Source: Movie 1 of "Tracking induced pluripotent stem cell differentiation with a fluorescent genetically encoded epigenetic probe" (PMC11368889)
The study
The authors build a fluorescent probe, MPP8-Green (two MPP8 chromodomains, mNeonGreen and a nuclear localization signal), that binds H3K9me3, a histone mark of inactive chromatin. They use it with image analysis to follow living human induced pluripotent stem cells (iPSCs, KYOU line) made to differentiate into induced neurons by the transcription factor ATOH1.

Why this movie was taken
It covers the first day after adding ATOH1-t2a-TagBFP2 lentivirus to iPSCs stably expressing MPP8-Green. Only a green channel is seen in the supplied frames; it reports the probe, whose expression level differs between cells. TagBFP2, the marker of ATOH1 expression, is not seen. Single panel, Nikon Ti2 microscope, 60x oil objective, 37 °C. One image per hour over 24 h (25 frames); no clock is printed. Scale bar 20 µm. Several fields were recorded, and it is unsure whether all frames show the same one.

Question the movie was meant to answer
Does the distribution of the H3K9me3 probe in the nuclei change during the first 24 h after ATOH1 transduction, and if so, when?

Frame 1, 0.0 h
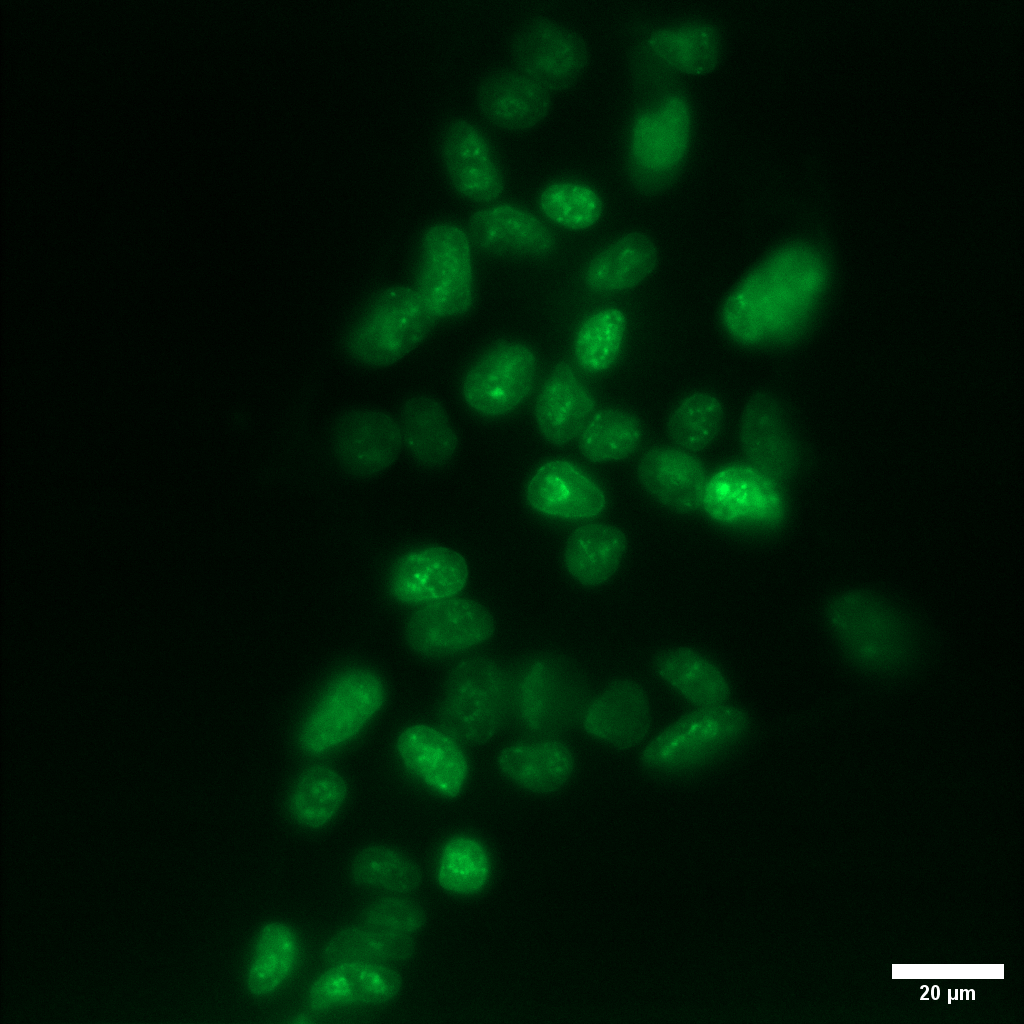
These are human iPSCs growing as a loose colony, and the probe lets us read where each nucleus keeps its H3K9me3-marked, silenced chromatin. MPP8-Green is carried into the nucleus by its localization signal, and its paired chromodomains then grip H3K9me3. In other work, this mark is concentrated in repeat-rich heterochromatin, especially around centromeres, and also occurs at the nuclear edge and around nucleoli [PMC5456395]. Bound probe should therefore gather into foci, while free or sparsely bound probe gives a diffuse nuclear haze.

ATOH1 is a proneural bHLH transcription factor that pushes the cells out of pluripotency toward neurons. The experiment asks whether heterochromatin is rearranged as that begins. The virus must first enter, reverse-transcribe, integrate and be expressed, so this frame probably shows the pluripotent baseline.

Most nuclei are oval and combine a diffuse pool with scattered small foci. One nucleus also has a thin peripheral rim and a large interior cluster, possibly perinucleolar heterochromatin. The cells already differ from one another: some have many crisp foci, others are nearly even. Overall brightness mostly reflects how much probe a cell makes, so the pattern within each nucleus is the useful readout. Smooth-looking nuclei that lie out of focus cannot be judged. The baseline also includes division: in one dim cell low in the colony, a faint straight chromatin band about 12 µm long crosses a haze without a nuclear outline, probably a metaphase plate whose probe has largely spread through the cell.

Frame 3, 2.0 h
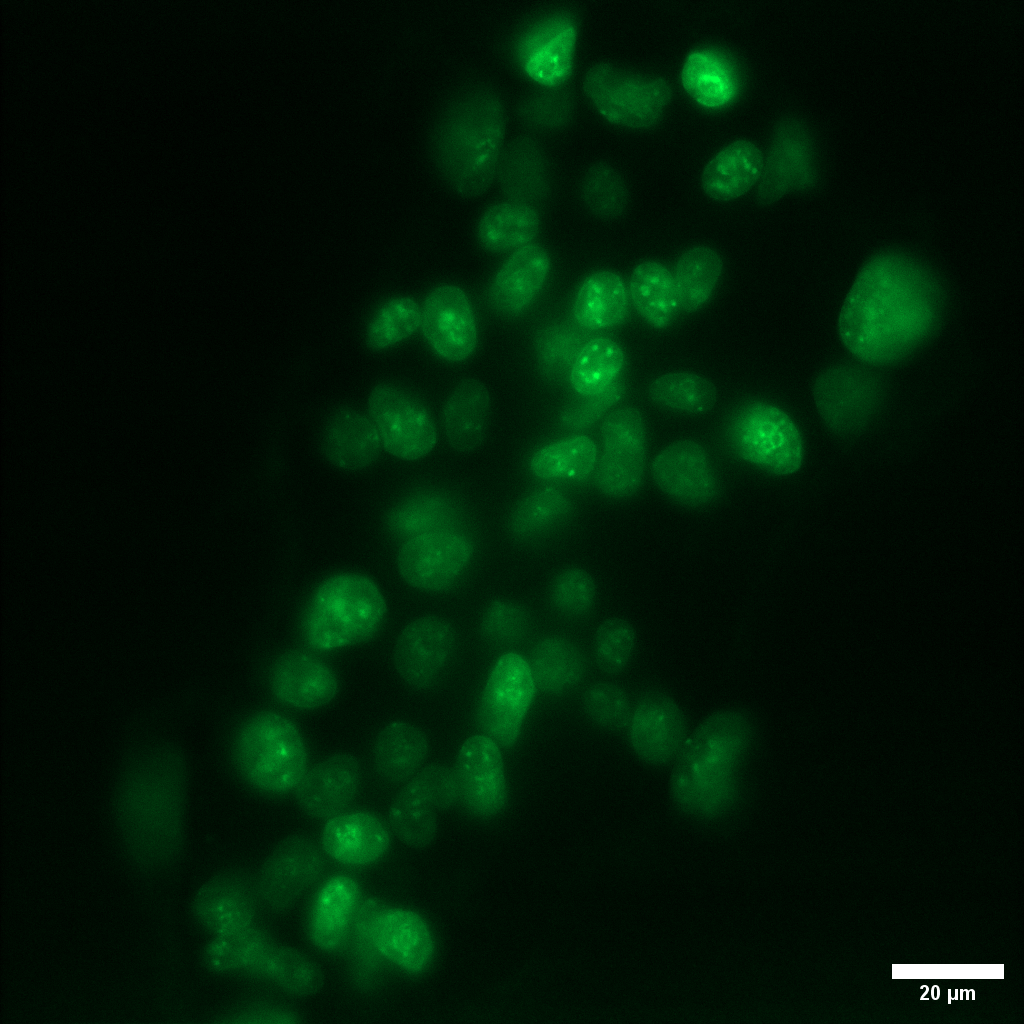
These iPSCs are dividing, so their heterochromatin is being packed and rebuilt by the ordinary cell cycle. The faint plate of 0 h is gone by 1 h. At 1 h, two pairs of compact, probe-rich chromatin masses lie about 15 and 18 µm apart in the upper colony, probably sister sets in late anaphase or telophase. A still brighter, blurred pair about 19 µm apart at the colony's top is probably a third. Little haze surrounds the two sharp pairs, so MPP8-Green is concentrated on the chromosomes. Compaction raises its local density. For HP1, whose chromodomain binds the same mark, Aurora B phosphorylation of H3S10 in mitosis causes release from chromatin [PMC5852645]. If the same holds for this probe, rebinding as cells exit may also contribute.

By 2 h no condensed sets remain. Small oval nuclei with coarse foci lie nearby, and two bright nuclei replace the top pair; these are plausible daughters that have decondensed, although hourly sampling prevents certain tracking. A probe-rich nucleus near the right edge now shows rings around darker spaces, probably perinucleolar heterochromatin, though focus could have revealed them. Most other nuclei keep the baseline mix of haze and foci. This is too early to credit ATOH1.

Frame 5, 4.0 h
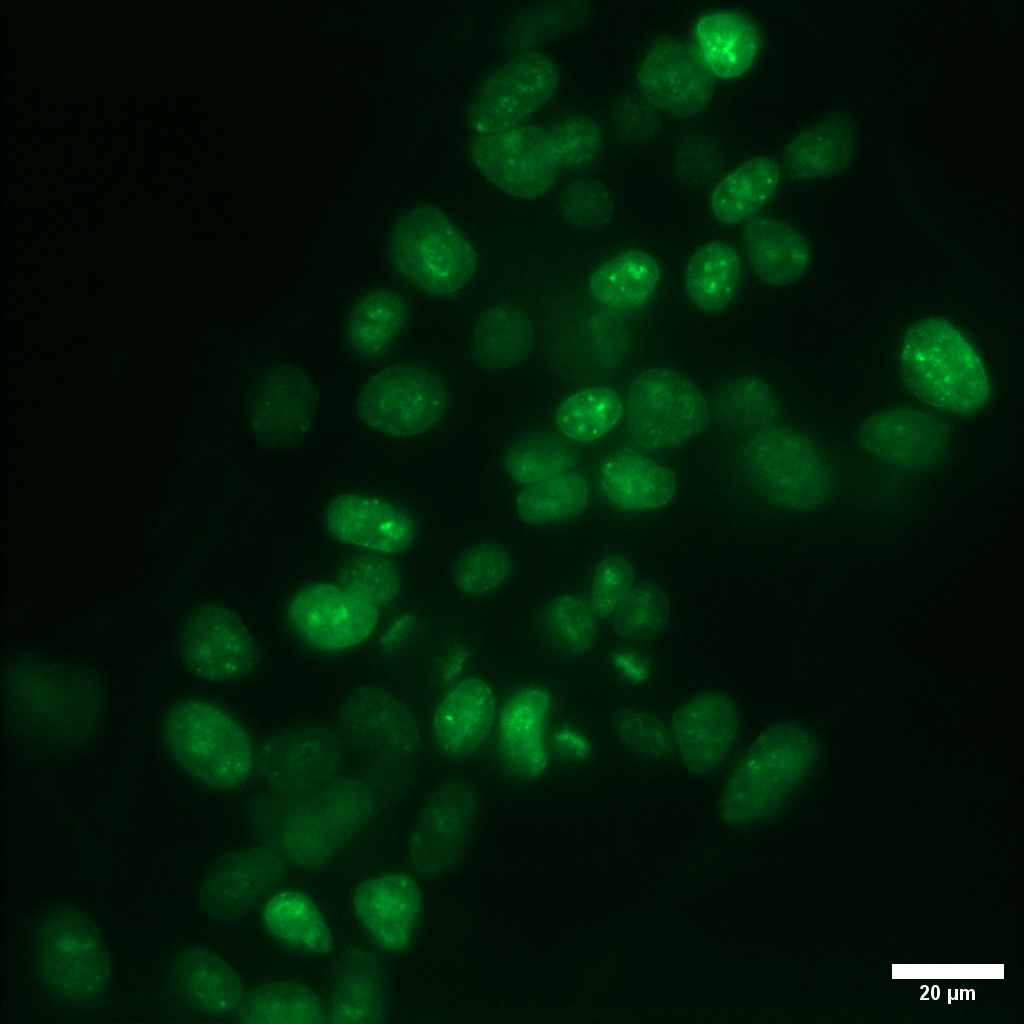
Two more cells are separating their chromosomes and a third has aligned them, so division continues in these iPSCs and remains the strongest heterochromatin change so far. At 4 h, two pairs of short, parallel chromatin plates lie about 11 and 17 µm apart in the lower-middle colony, facing each other across each division axis as sister sets do in late anaphase or telophase. MPP8-Green marks these plates more strongly than the haze around them. None was evident at 3 h, although a blurred, hazy cell above the site of the left pair may already have been in mitosis. In the upper-middle colony, another cell at 4 h holds a faint upright band in a broad haze, probably a metaphase plate. It resembles the 0 h cell and again shows much of the probe off the chromosomes before they separate.

An interphase nucleus beside one plate is now kidney-shaped, its hollow facing that plate. The dividing neighbour, rounded and stiff, probably pressed it in.

Small nuclei in the upper colony keep several coarse foci. The large nucleus at the right edge now shows many, but it was blurred earlier, so improved focus may explain this. The ringed pattern seen at 2 h is no longer distinct. No colony-wide redistribution suggests an ATOH1 effect.

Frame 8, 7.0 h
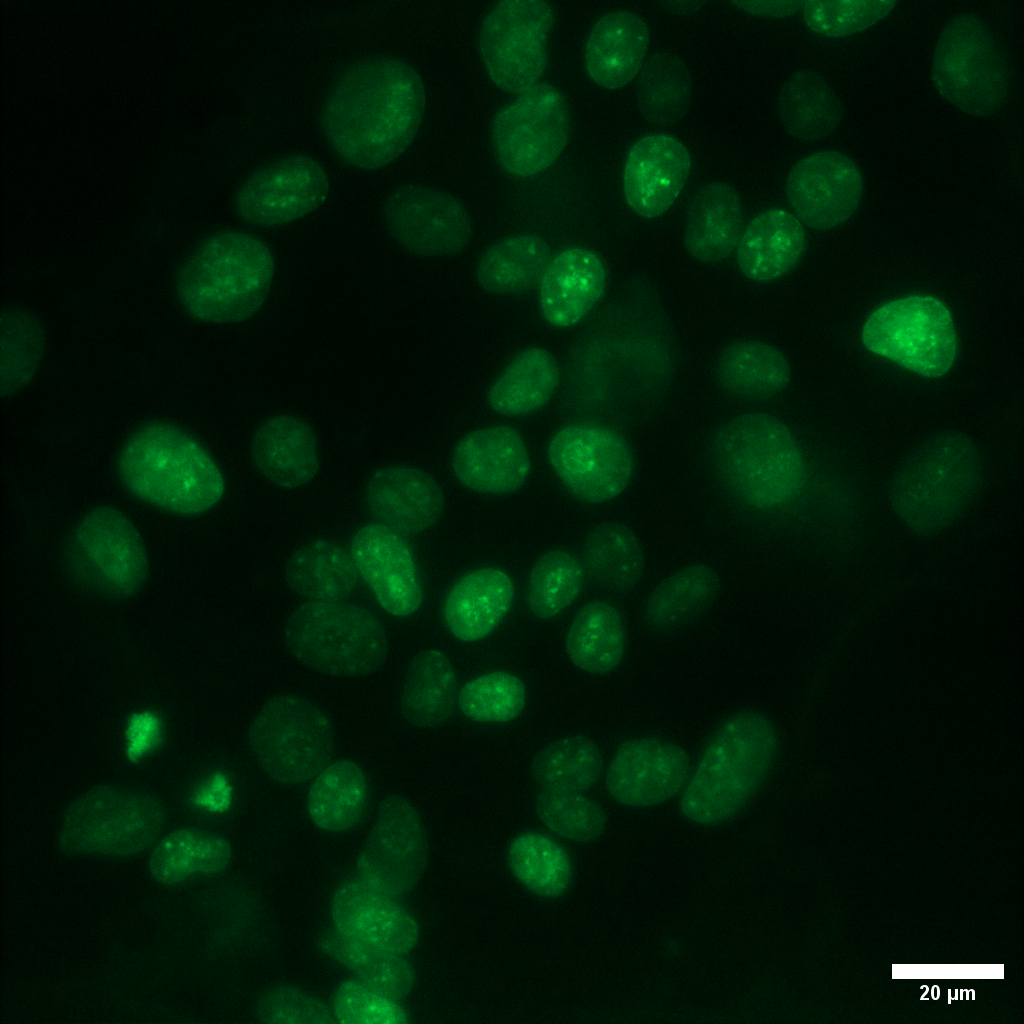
The iPSCs finish one round of divisions and start others, and one cell now shows heterochromatin fading before its nucleus opens. By 5 h the four plates are gone, and small oval nuclei near their sites are probably daughters whose chromatin has decondensed and whose envelopes have re-formed. The kidney-shaped nucleus is oval at 5 h, supporting the idea that its dividing neighbour dented it. At 6 h it is strikingly even: the local contrast of its foci has fallen by more than half although its outline persists, and faint haze lies in the cytoplasm beside it. By 7 h two equally bright nuclei with foci, about 31 µm apart, lie around its site. It has probably divided, and the smooth stage fits MPP8-Green leaving its foci in prophase.

At 7 h another cell near the lower left edge has two compact chromatin masses about 16 µm apart, probably sister sets. A large interphase nucleus lay there at 6 h, so mitosis took under about an hour. Below it, a dim nucleus gives way at 7 h to a haze around an irregular chromatin band.

A central nucleus keeps its coarse foci throughout. Its neighbour shows a ring at 6 and 7 h, perhaps perinucleolar H3K9me3, though focus could reveal it. Nuclei also move apart around a widening gap, probably through cell migration. No shared redistribution yet points to ATOH1.

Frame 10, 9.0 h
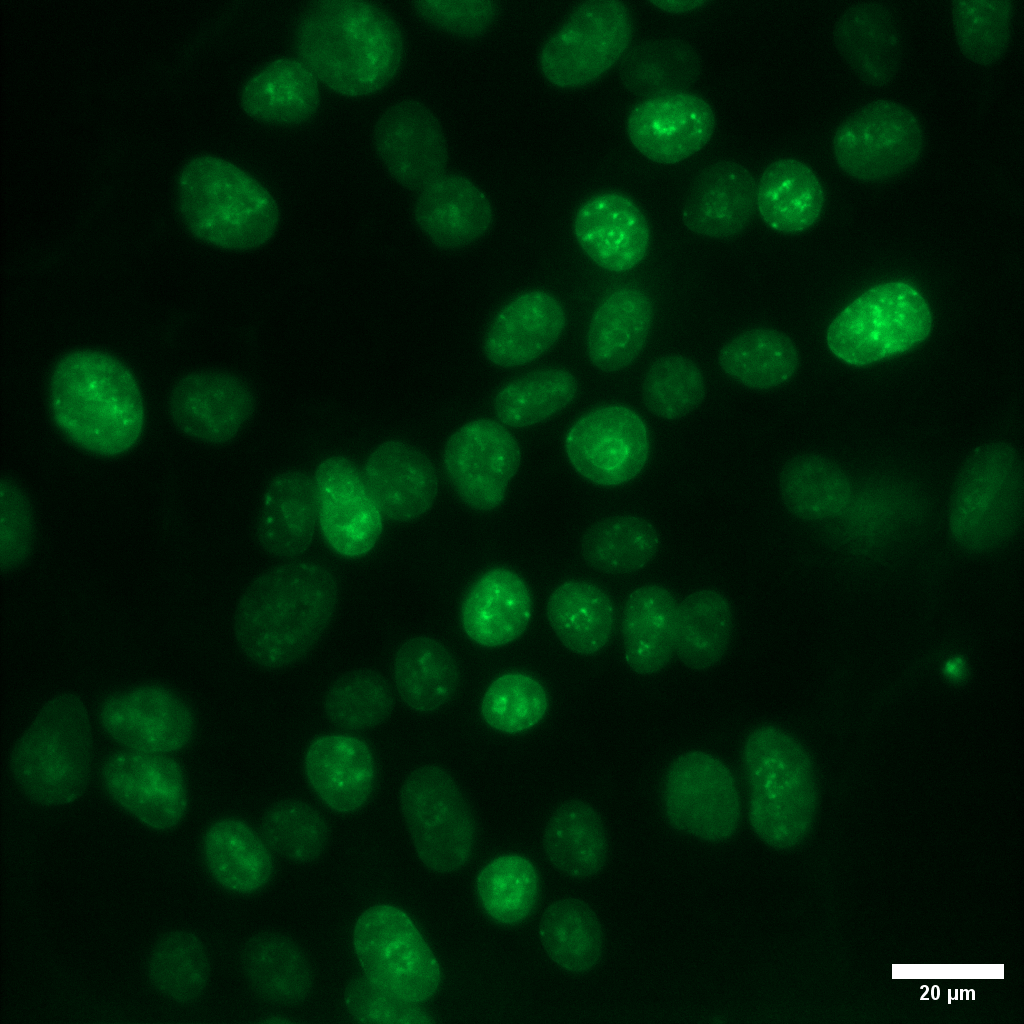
The iPSCs keep dividing, and the probe catches several more cells in earlier mitosis. The two chromatin masses of 7 h are gone by 8 h; oval nuclei with coarse foci now lie nearby, consistent with decondensed daughters. The hazy cell below them is replaced by two small dim nuclei about 19 µm apart. The broad haze in the upper-middle colony at 7 h gives way by 8 h to two new nuclei flanking its site, so it was probably a mitotic cell out of focus, its unbound MPP8-Green released by envelope breakdown. A dim lower-left nucleus repeats this: it is replaced by a similar haze at 8 h, then by two small, equally dim nuclei about 26 µm apart at 9 h.

At lower right, one nucleus loses its foci between 8 and 9 h while its outline stays sharp, halving its local contrast. This resembles the smooth nucleus of 6 h and may mark entry into mitosis.

The central nucleus with a ring keeps it through 9 h, now sharply, strengthening the perinucleolar reading. The probe-rich nucleus near the right edge stretches and rounds again, probably under cell-movement forces, while keeping its foci. A new compact speck at lower right may be chromatin from a dying cell. No shared shift suggests ATOH1 yet.

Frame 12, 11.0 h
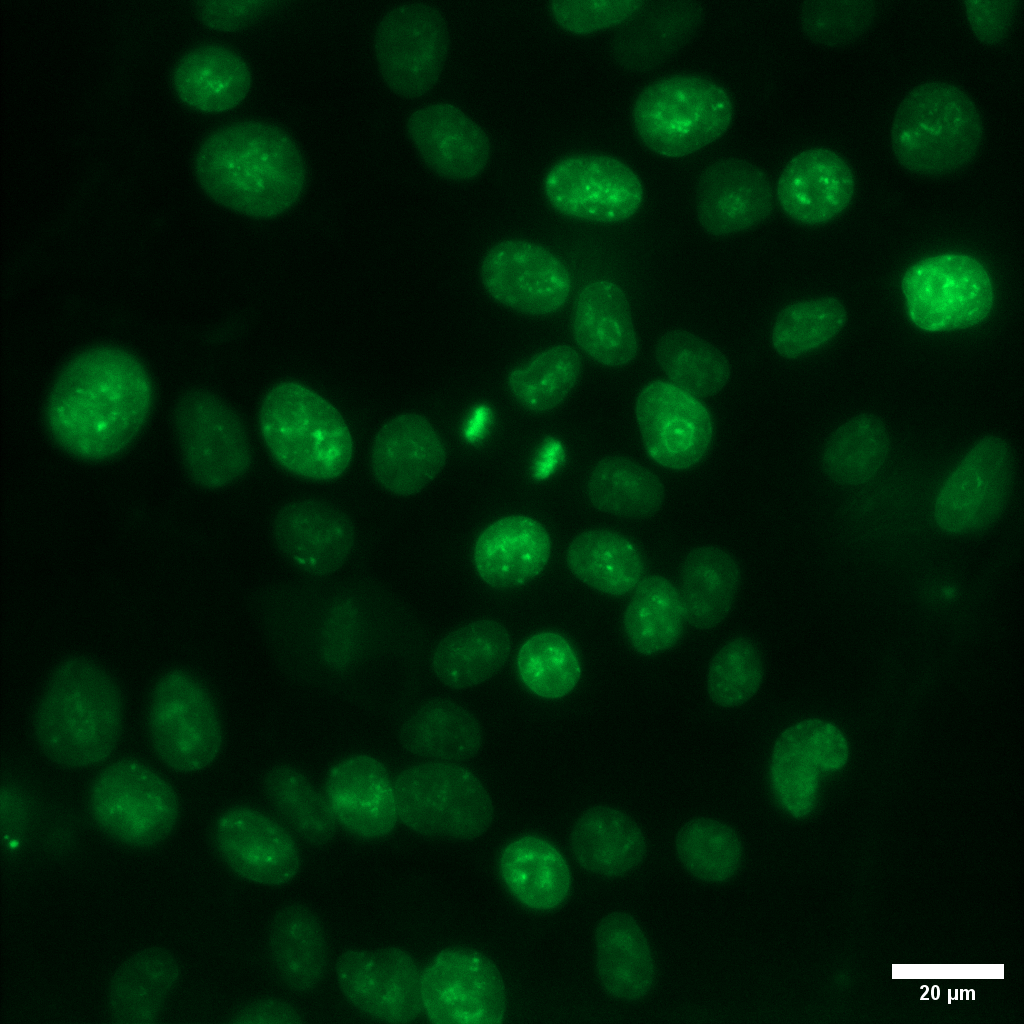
The iPSCs are still cycling, and two mitotic stages suggest how the probe's grip on chromatin changes. A large, dim nucleus left of centre at 10 h has lost its boundary by 11 h. A faint chromatin band, probably a metaphase or prometaphase plate, sits in a cell-wide haze and is only about 2.5 times as bright, so envelope breakdown has released much of its MPP8-Green into the cytoplasm. In the colony centre, a nucleus still in interphase at 10 h has become two probe-rich plates 14 µm apart, probably in anaphase and more than ten times as bright as the space between them. The contrast fits weak binding while H3S10 is phosphorylated and rebinding at exit, but these are different cells with different expression and focus.

At lower right, the smooth nucleus of 9 h is replaced at 10 h by two small ones with foci, about 29 µm apart, plausibly daughters. Foci again faded just before division, while the envelope still held the probe in. The neighbouring nucleus turns kidney-shaped and remains so at 11 h, so brief pressing by that division may not fully explain it.

The central nucleus keeps its ring, and a neighbour shows a looser one, so H3K9me3 around the nucleolus appears stable in at least one cell. No shared ATOH1 response is visible.

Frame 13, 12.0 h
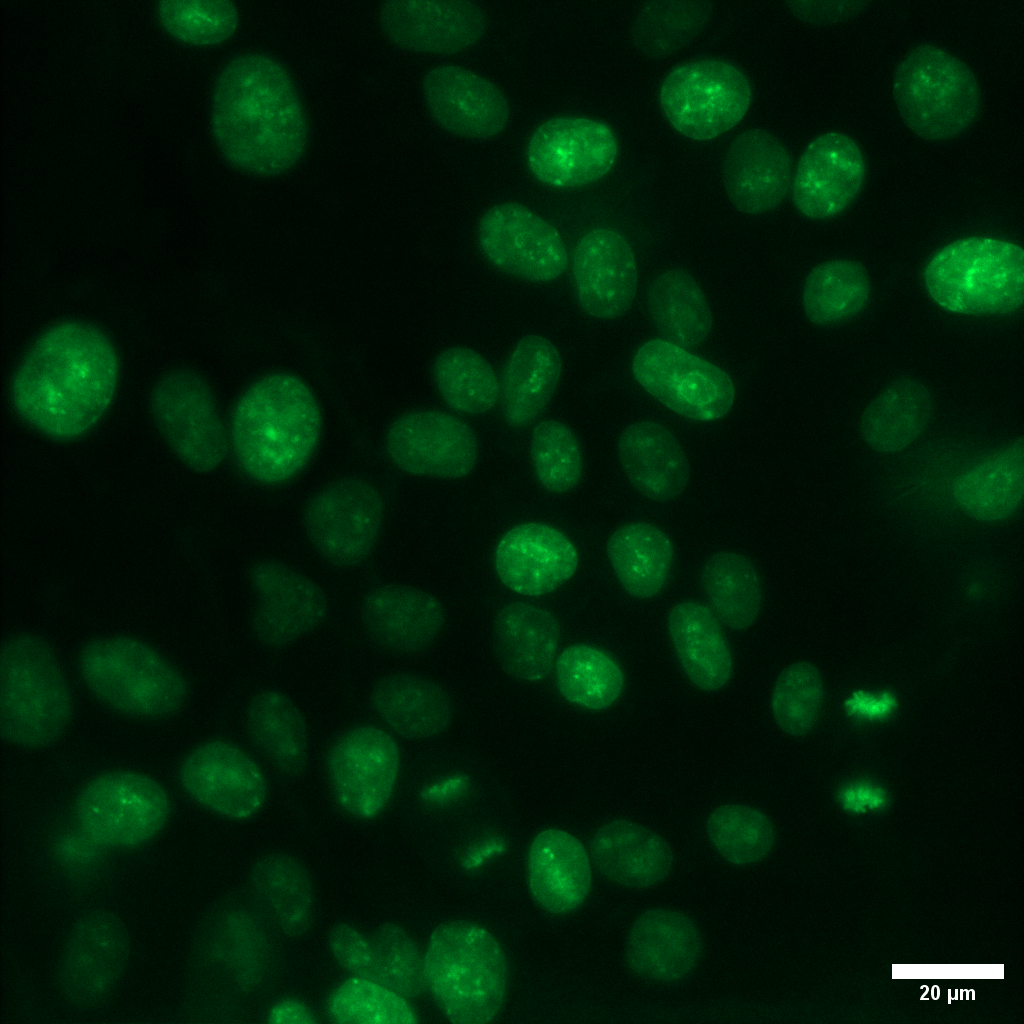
The iPSCs complete two divisions and show three new ones, so mitosis still dominates the heterochromatin changes. The faint chromatin band of 11 h is replaced by two dim oval nuclei about 20 µm apart, one on each face, which supports its being a metaphase plate. The cell-wide haze has cleared and MPP8-Green is nuclear again, so the re-formed envelopes have probably re-imported it. The central anaphase plates have likewise become two small nuclei, already with foci, so H3K9me3 domains can be seen again within an hour.

The kidney-shaped nucleus at lower right is gone, and jagged sister plates 16 µm apart lie near its site; its deformation probably did not stop it dividing. A large dim nucleus at lower centre similarly gives way to dimmer plates 13 µm apart, consistent with probe level being a property of each cell. Near the lower left, a third cell is blurred haze around a faint band, probably in metaphase.

The looser ring in the neighbouring nucleus has become scattered foci, so rotation, focus or rearrangement can change such patterns. The central nucleus, though now elongated, keeps a closed ring with a bright spot inside it, as it has for several hours. No shared ATOH1 response appears.

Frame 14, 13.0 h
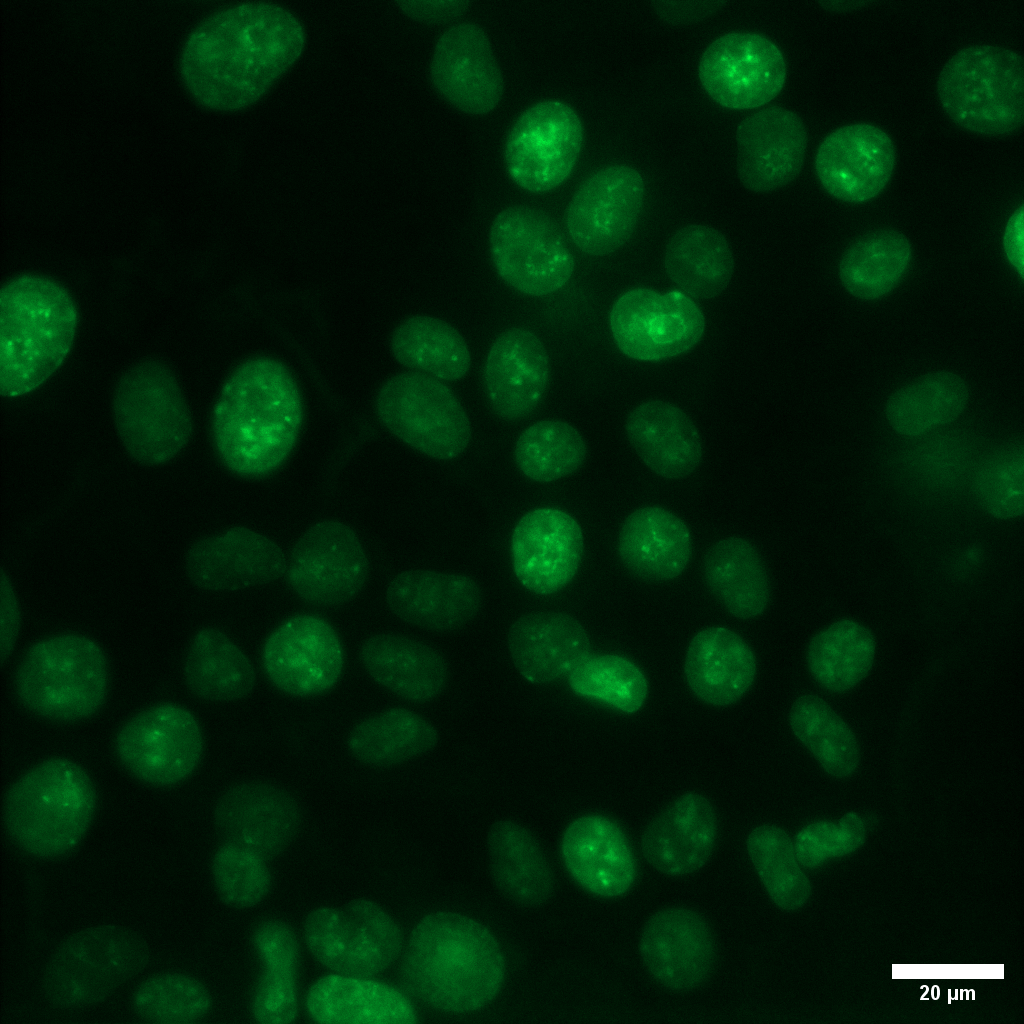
The iPSCs finish the divisions of 12 h, and no condensed chromatin sets remain at 13 h, so this hour shows exit from mitosis and interphase movement. The jagged plates at lower right are replaced by small nuclei, probably an elongated one and a lobed one about 19 µm apart. The lobes may mean the envelope re-formed around uneven chromatin, or that a neighbour is pressing on it. The dimmer plates at lower centre have probably become two dim, narrow nuclei about 32 µm apart, as daughters spread away from each other. A dumbbell-shaped body, plausibly two touching daughters, lies near the hazy cell of 12 h.

The ringed central nucleus becomes shorter and notched, yet keeps its probe-rich interior ring, though less complete. A ring that survives this deformation modestly favours perinucleolar H3K9me3 in that cell.

Other nuclei bend or shift toward the field edges, probably through crowding and migration. One large lower nucleus has become nearly even, with local contrast roughly half its value at 10 h. It may be leaving focus, but the smooth nuclei of 6 and 9 h were gone an hour later with likely daughters in their place, so entry into mitosis is likelier. Elsewhere foci persist, with no shared ATOH1 response.

